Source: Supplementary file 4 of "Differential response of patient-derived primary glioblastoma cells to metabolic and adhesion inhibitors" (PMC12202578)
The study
The authors culture stem-like cells from tumour regions with different 5-ALA fluorescence at surgery (strong core, weak rim, non-fluorescent margin) and test two drugs on them: GSK2256098, a FAK (adhesion) inhibitor, and Gboxin, an F0F1 ATP synthase inhibitor.

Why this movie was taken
To record cells on a soft substrate without drug, for comparison with treated cells. The printed label reads Patient B, line S1 (strongly fluorescent), prior to treatment. The text's numbering would make Video 4 a post-GSK movie, so the match is uncertain; the label is followed here. Cells sit on ECM-coated PDMS (shear modulus about 1.5 kPa). Single-panel greyscale transmitted-light time-lapse, with no fluorescent marker; 'fluorescent' in the label refers to the source tissue. The methods give one image every 10 min; 134 frames would be about 22 h, but no clock is printed. The white bar is a scale bar of unprinted length (a related still figure uses 100 µm).

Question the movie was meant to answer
How do untreated S1 cells behave over time on this substrate, in shape, attachment, movement and number?

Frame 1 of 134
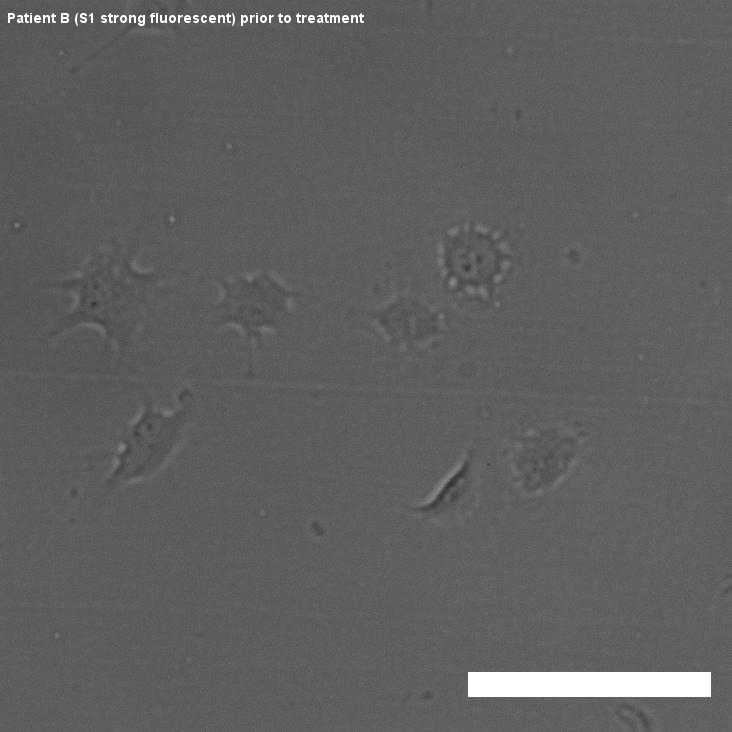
These are stem-like glioblastoma cells from a tumour's strongly 5-ALA-fluorescent core, sparsely attached to matrix-coated soft PDMS. Integrins bind the coating and recruit FAK, which regulates how adhesions form and turn over; actin polymerisation pushes the edge outward while myosin II pulls on the anchored points, and mitochondrial ATP synthase helps supply the energy. Those are the two nodes the study's drugs target, so this movie should show the undrugged baseline of shape, grip, movement and number, if its label is right.

The cells are already attached but differ in shape. Three of them hold stellate outlines, with thin processes ending at anchored tips and inward-curving edges between, the shape expected when contractile cortex is strung between separate adhesions. A lower cell is elongated, and its neighbour to the right is a narrow, curved ridge with a faint thin sheet on one side, probably a polarised cell with a lamella. Another cell is broad and granular, with no clear front.

The rounded cell carries a ring of bright knobs around a body with dark spots. These are probably blebs or short ruffles; incomplete spreading, early detachment or stress could each explain them, and one frame cannot decide. Most cells stand apart, so early movement should mainly reflect individual behaviour.

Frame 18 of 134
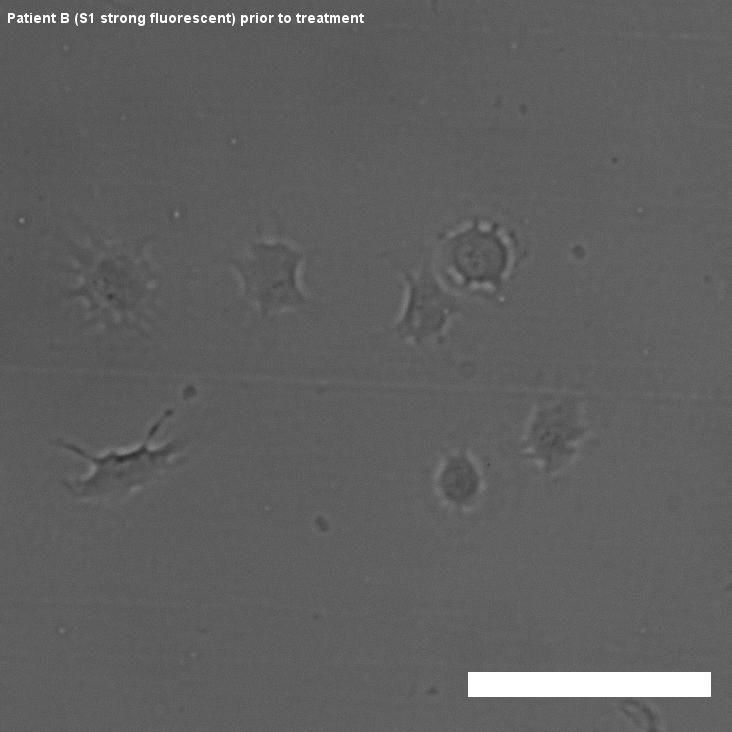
The cells are remodelling their grip far more than they travel: over about three hours, if frames are 10 min apart, they keep making and releasing attachments while most bodies shift less than a cell width. The middle stellate cell loses its long lower process and its taut, inward-curved edge switches from the left side to the right, as expected if adhesions turn over and myosin tension is redistributed. The left cell replaces its broad arcs with many short radial spikes and barely moves.

The lower elongated cell stretches into a long bow, shortens, and shifts away down and left, leaving thin, partly beaded strands that are probably retraction fibres still stuck to the matrix.

The narrow ridge opened into a small polygon, then compacted to an oval, so my reading of it as a polarised cell with a lamella does not hold. The knobbed cell neither spreads nor detaches, making brief detachment or ordinary mitotic rounding less likely; the third stellate cell now abuts it. No division is visible.

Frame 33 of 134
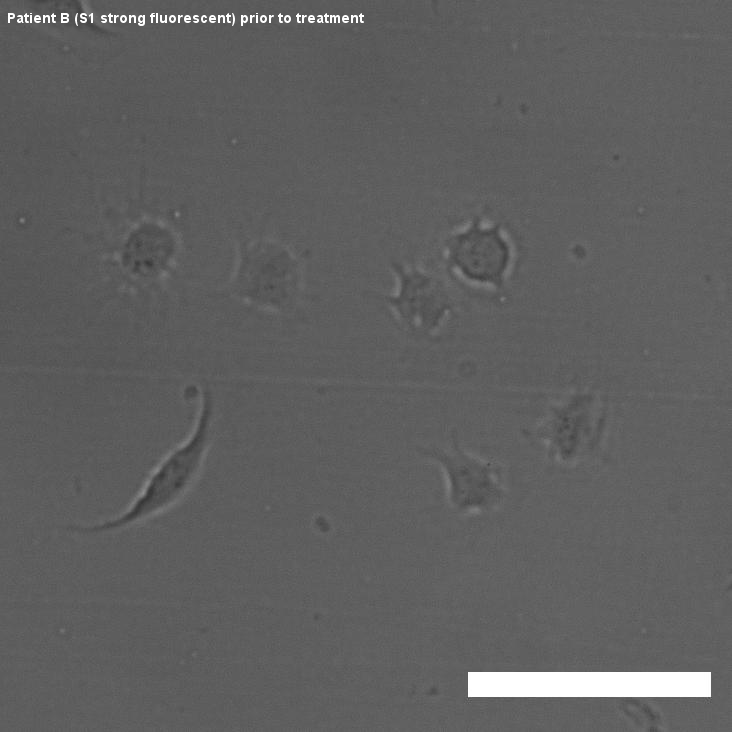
The cells can reverse their shape changes, and two of them now turn this remodelling into displacement. Over about 2.5 hours at the assumed frame rate, the lower-left cell draws in its old strands and pushes a process up and right. It then swings from a broad bow to a diagonal spindle as its body follows to the right by about 19 µm, if the scale bar is 100 µm. Its opposite tail shortens and lengthens repeatedly, probably because rear adhesions and contraction compete with the advancing end. It moves right past where it was at frame 18, so its earlier leftward shift was not the start of persistent migration.

The left cell compacts as it shifts up and right, leaving fine radial fibres on the matrix, consistent with partial release under tension.

The oval cell re-spreads into a star without dividing, so its compaction was probably contractile rather than mitosis or death. The knobbed cell becomes more angular but stays put, while its neighbour draws back slightly. Another cell pushes a curved edge in and out of view at the top-left border, but its body does not enter, so it does not add to the count. No division is visible.

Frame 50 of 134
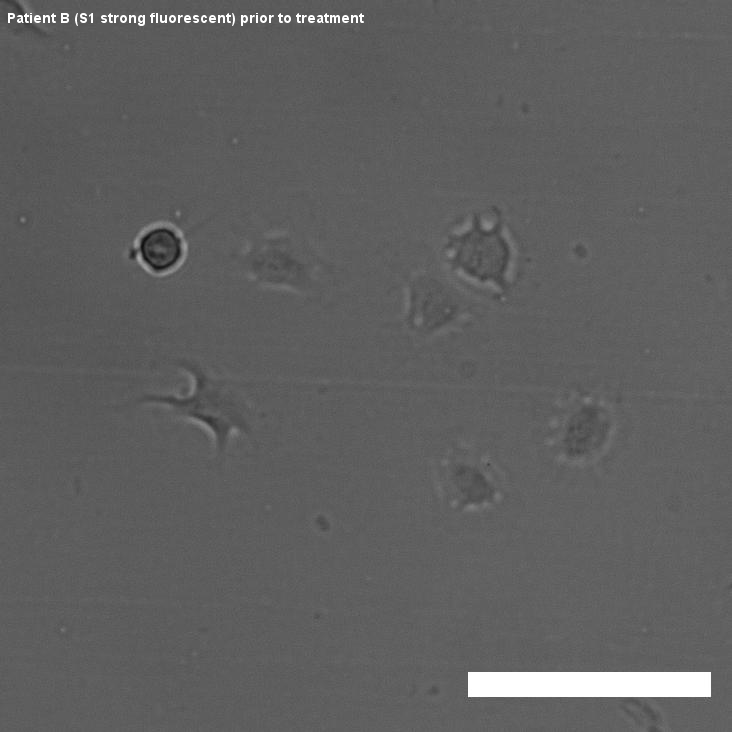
The left cell has probably entered mitosis. It first spreads again into a broad, diagonal spindle, so its earlier compaction was not the start of this event. It is still spread at frame 48, has drawn into a small body with knob-tipped arms one frame later, and by frame 50 (about 20 min at the assumed rate) is a smooth, highly refractile sphere. In dividing cells generally, CDK1 signalling dismantles most focal adhesions while RhoA-driven myosin tension and osmotic pressure round the cortex. The arms are probably processes withdrawing along retraction fibres, and one fine strand still reaches up and right. The interior is mottled, with no clear metaphase plate. Without a DNA marker, death or detachment remains possible; two daughters would settle it.

The lower-left cell, which had been moving right, now advances mainly up: its long tail thins and retracts, and its body follows. It then branches into several processes with deeply curved edges between them, so its single axis is lost and its next direction is open.

The other cells remodel their edges with little travel, and the knobbed cell stays put with its neighbour pressed against it again.

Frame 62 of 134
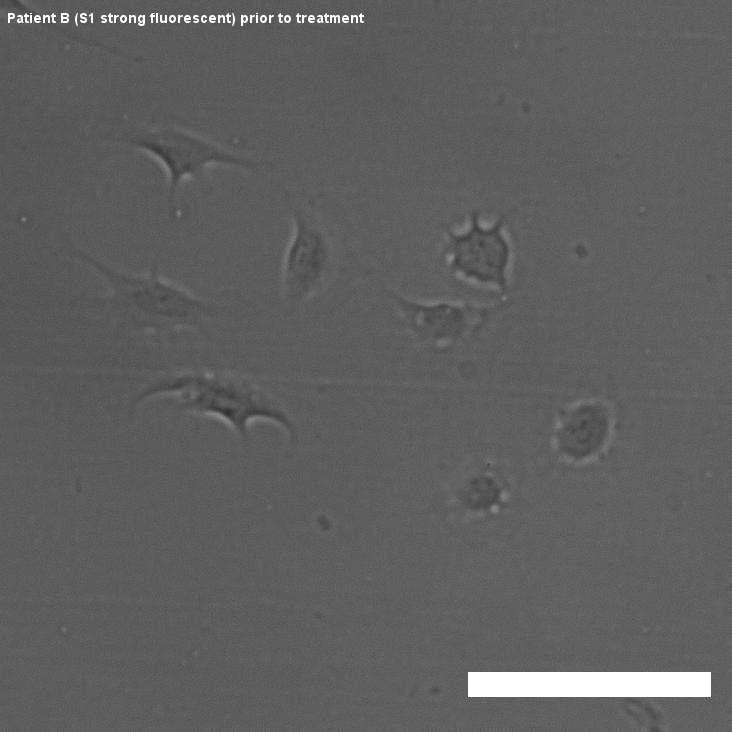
The left cell completes mitosis, settling the earlier question against death or simple detachment: the refractile sphere becomes two knobbly bodies by frame 54, and both are flat and spread by frame 56, about 20 min later at the assumed rate. The knobs are probably blebs, common when cortical tension is uneven during cytokinesis. Such fast re-spreading fits integrin adhesions reforming as CDK1 activity falls, and shows that the soft matrix supports division without drug.

The daughters then pull apart. A tether between them thins as the upper one moves away and is broken by frame 61; it could be the cytokinetic bridge or a trailing process, as no midbody is resolved. The upper daughter also sends a thin process to the middle cell by frames 56–57 and then draws it back. The middle cell had already turned upright at frame 54, before that process existed, so contact did not cause the turn. Its shift right, about 10 µm if the scale bar is 100 µm, comes mostly after the touch and could be a response to it.

The lower-left cell extends a long, knob-tipped process and withdraws it within about 40 min, while its body edges right. The knobbed cell stays put.

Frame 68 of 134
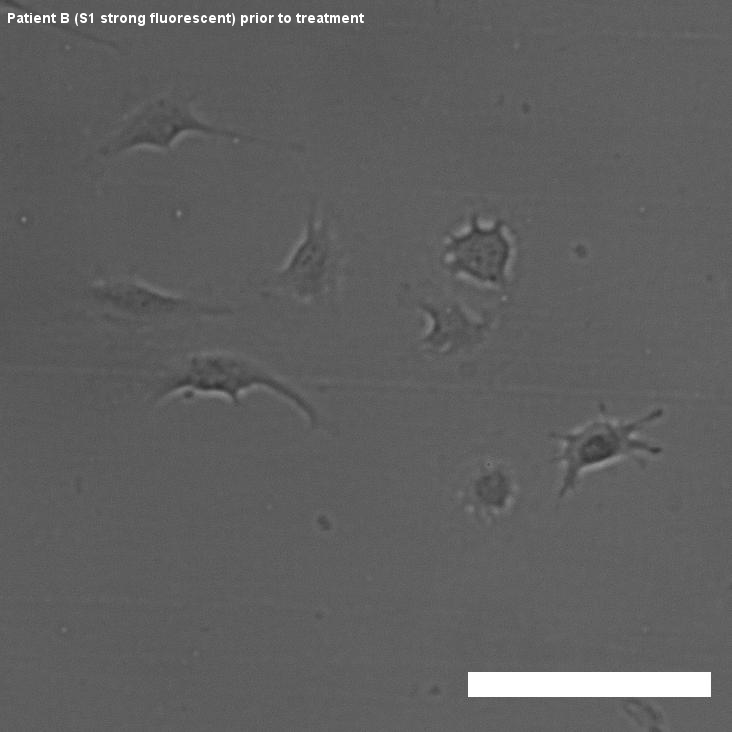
The rightmost cell is pulling in its margin and has probably begun to round up for mitosis. It keeps a compact oval shape for about 40 min at the assumed rate, then thin arms show beyond it by frame 67. By frame 68 the arms are thicker, knob-tipped and slightly shorter around a smaller, darker body, the look the left cell had one frame before it became a sphere. They are therefore more likely fibres and processes bared as a margin too thin to see draws inward than new protrusions, probably as adhesions are dismantled and myosin tension rises. A brief burst of protrusion remains possible, because the arms appear between two frames; a refractile sphere would favour mitosis.

The lower-left cell repeats its cycle: its left process arches, straightens into a thin strand as if pulled taut, then recoils into a knob by the body, while its right end lengthens.

Both daughters simplify into polarised shapes. The upper one loses its downward process and moves up and left, trailing a long right-hand process; the lower becomes a spindle. The knobbed and middle cells make little net movement, and no new division is visible.

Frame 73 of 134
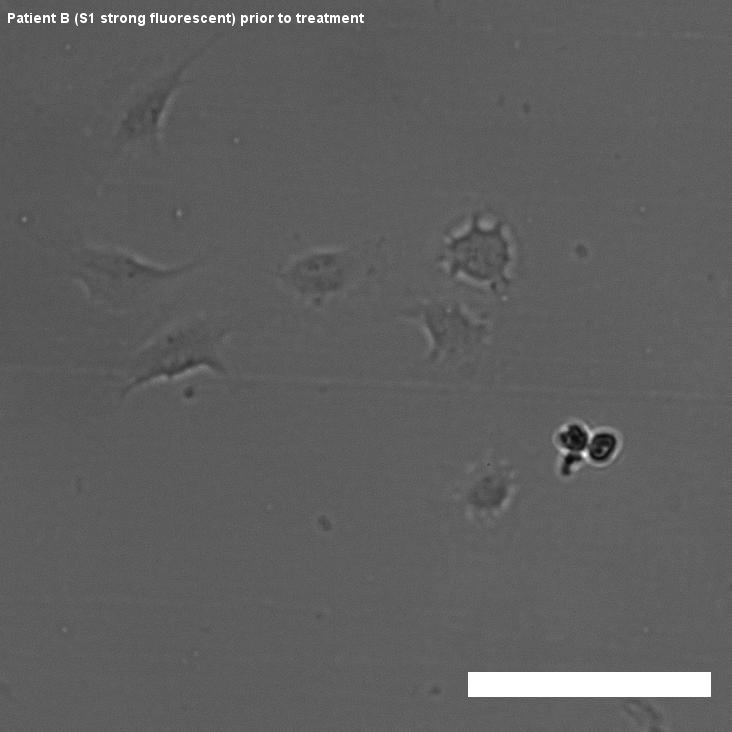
The rightmost cell has probably entered mitosis and begun to divide. Its arms are withdrawn between frames 68 and 69, leaving a refractile body that becomes nearly spherical and stays compact through frame 72, about 30 min at the assumed rate. By frame 73 it has become two similar rounded bodies with a smaller dark lobe. Rounding and then splitting matches the earlier division, probably by RhoA-driven cortical tension and then an actomyosin ring, and supports reading the arms as pre-mitotic retraction. The lobe grows where a small point left from an arm persisted through the rounded stage, so it may be a large bleb or an incompletely withdrawn arm. Apoptotic fragmentation or a three-way division remains possible until the pieces re-spread.

The upper daughter of the first division withdraws its trailing process and sends a new one up and right, so its polarity was short-lived. The lower-left cell likewise withdraws its long right arm and shifts up and left, a reversal. The knobbed cell stays put.

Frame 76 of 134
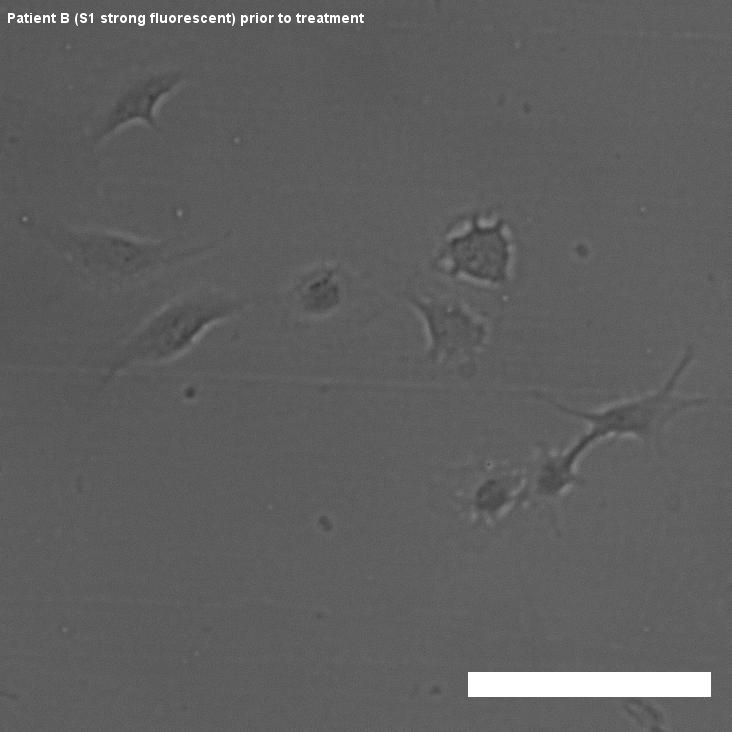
The rightmost cell has divided into two living daughters, which rules out apoptotic fragmentation and a lasting three-way split. The rounded bodies flatten and put out thin arms within one frame (about 10 min at the assumed rate), and no third body remains. The dark lobe was therefore probably a bleb or process that one daughter took back.

The daughters then pull apart but stay joined by a thick, curved strand. It probably includes the cytokinetic bridge, stretched as each daughter pulls on new adhesions, though an overlapping process is possible without a visible midbody. Their shapes diverge: the upper daughter becomes a long-armed star, while the lower one first spreads toward the neighbouring spiky cell, then shrinks back to a compact, spiky body, perhaps through contact or tension from its sister.

The first division's upper daughter swaps its up-right process for one pointing down-left, reversing again. The middle cell compacts without becoming refractile, so contraction is likelier than mitosis so far. The knobbed cell stays put.

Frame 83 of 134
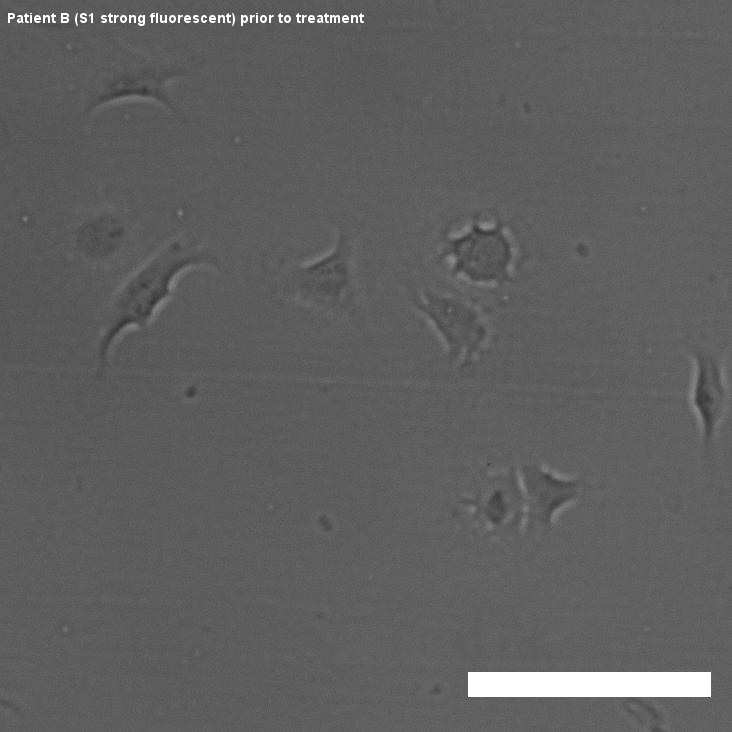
The second pair of daughters completes its separation and diverges in behaviour. Their strand is still taut one frame after the last note and no longer continuous by frame 79, consistent with abscission or withdrawal of an overlapping process; no midbody is resolved. The upper daughter then moves right by about a body length, trailing a tail that shortens as it turns into an upright spindle, probably as rear adhesions release under myosin tension. Its sister lengthens, then broadens into a concave-edged shape against the spiky cell, so its earlier compaction was brief and contact did not stop re-spreading.

The middle cell also re-spreads into a polygon without dividing, supporting contraction over mitosis. The first division's lower daughter withdraws its right-hand process, leaving short-lived remnants, and becomes a faint, round disc. Its low refractility suggests flat, unpolarised spreading rather than mitotic rounding. The original lower-left cell, just below it, extends a long tail, withdraws it within about 20 min at the assumed rate, then regrows a shorter one, while its body keeps travelling up and left by about 19 µm if the scale bar is 100 µm. So its tail reverses often, but its migration does not. The knobbed cell stays put, and no new division is visible.

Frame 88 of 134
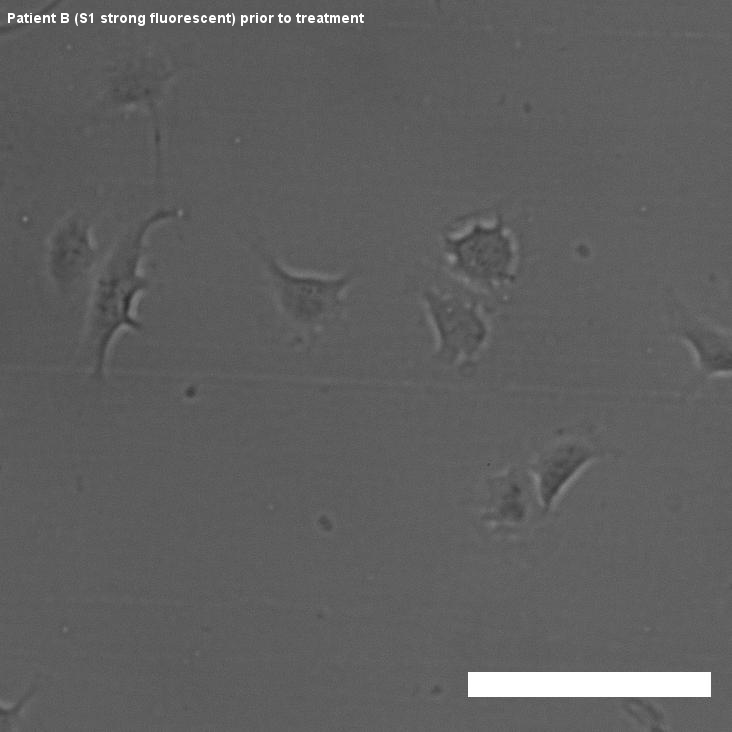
The left spindle and the top cell make brief process-to-process contact, the clearest interaction between separate cells so far. The spindle pushes out a thin, knob-tipped process in about 30 min at the assumed rate. By frame 87 a fine strand joins the two cells, but one frame later part of it hangs from the top cell while the spindle's tip is hooked aside. The strand may be the top cell's own process or the spindle's stuck to it; either way, no stable link forms.

The faint left disc slides left and gains a sharper edge without rounding, which supports flat spreading over mitosis.

The upper daughter of the second division stretches into a long-tailed spindle, retracts the tail, and partly leaves the field, so the visible count will understate proliferation. Its sister narrows into a crescent and eases away from the spiky cell, showing their contact is loose. The middle cell's taut edge spans two processes again. The knobbed cell stays put, and no division is visible.

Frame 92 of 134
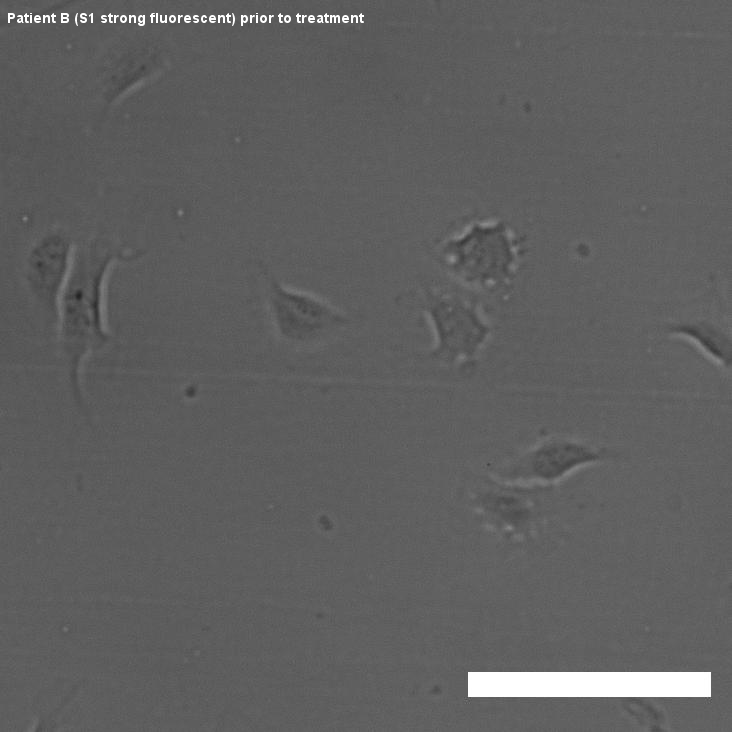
The left spindle and the top cell end their brief contact by withdrawing their processes. The top cell's hanging strand is gone within one frame, about 10 min at the assumed rate, while the spindle's hook lasts a frame longer. This makes the strand more likely the top cell's own process, though a stuck fragment could also have been drawn in. The spindle then shifts left, lengthens its lower tail and replaces its scalloped right edge with one long concave arc, suggesting that intermediate adhesions released and myosin tension now spans fewer anchors. The disc also edges left, so they stay close together; pushing or parallel movement could explain this.

The middle cell extends a knob-tipped process through frame 91, then recoils by frame 92, probably because its tip adhesion failed under tension.

The second division's lower daughter turns from a crescent into a spindle and extends along the spiky cell, renewing contact. The knobbed cell stays put; no division is visible.

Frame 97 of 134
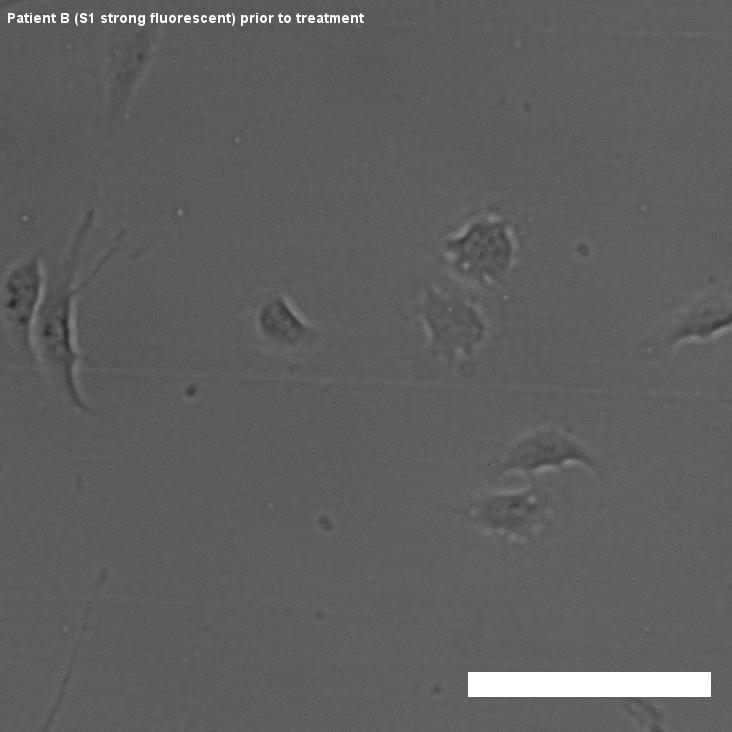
The left spindle probes space with one long process while its body moves the other way. It grows a thin arc up and right in about 30 min at the assumed rate, then thins and shortens it by frame 97 to a straighter stub. A second process lengthens from its shoulder meanwhile. The arc's slack curve suggests actin or microtubule growth outpaced pulling, and its loss suggests the tip never anchored firmly. The disc slides left at a similar pace, turning narrower and more granular, so the pair move in parallel, though pushing remains possible.

The middle cell collapses from a polygon to a small, rounded body by frame 95, keeping one taut edge. It compacted reversibly before and is not strongly refractile, so contraction is again likelier than mitosis.

A cell outside the field at lower left withdraws one thin process by frame 93 and sends in a longer, knob-tipped one, which gains about 20 µm per frame between frames 95 and 97 if the scale bar is 100 µm; it too is probing by extension and retraction. The second division's lower daughter draws back from the spiky cell, opening a small gap with curved edges on both cells. The knobbed cell stays put; no division is visible.

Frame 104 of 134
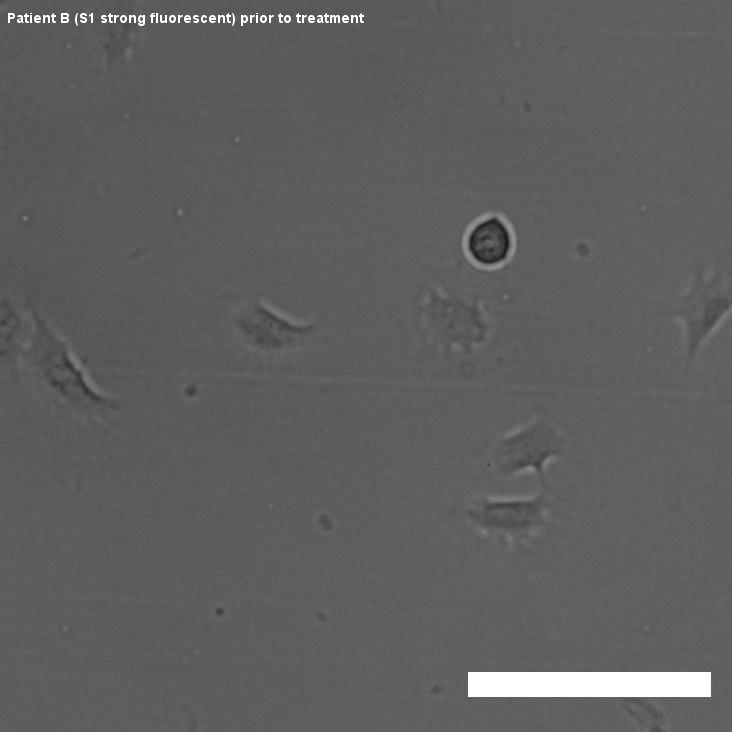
The knobbed cell, stationary until now, has probably entered mitosis. Its body becomes a clearer circle inside the spiky margin by frame 101; angular projections still extend from it at frame 102, but one frame later (about 10 min at the assumed rate) it is a compact, highly refractile sphere, smooth by frame 104. The rounding matches the two earlier divisions, so its immobility need not have meant failing health, but detachment or death remains possible until daughters appear. Its neighbour stays flat, so the trigger looks cell-specific.

The middle cell re-spreads without dividing, again supporting reversible contraction. The left spindle withdraws both upper processes by frame 101 and tilts down and right, while the disc slides left until the image border cuts it. The two still touch at the spindle's upper end, so their paths neither show nor exclude pushing.

The second division's lower daughter reaches the spiky cell again through a narrow process, leaving a curved gap as both cells' facing edges bow under tension. The lower-left visitor's process shortens steadily, by about 24 µm per frame if the scale bar is 100 µm, and is gone by frame 100 without its body entering; the even pace suggests active withdrawal more than elastic recoil of a torn tip.

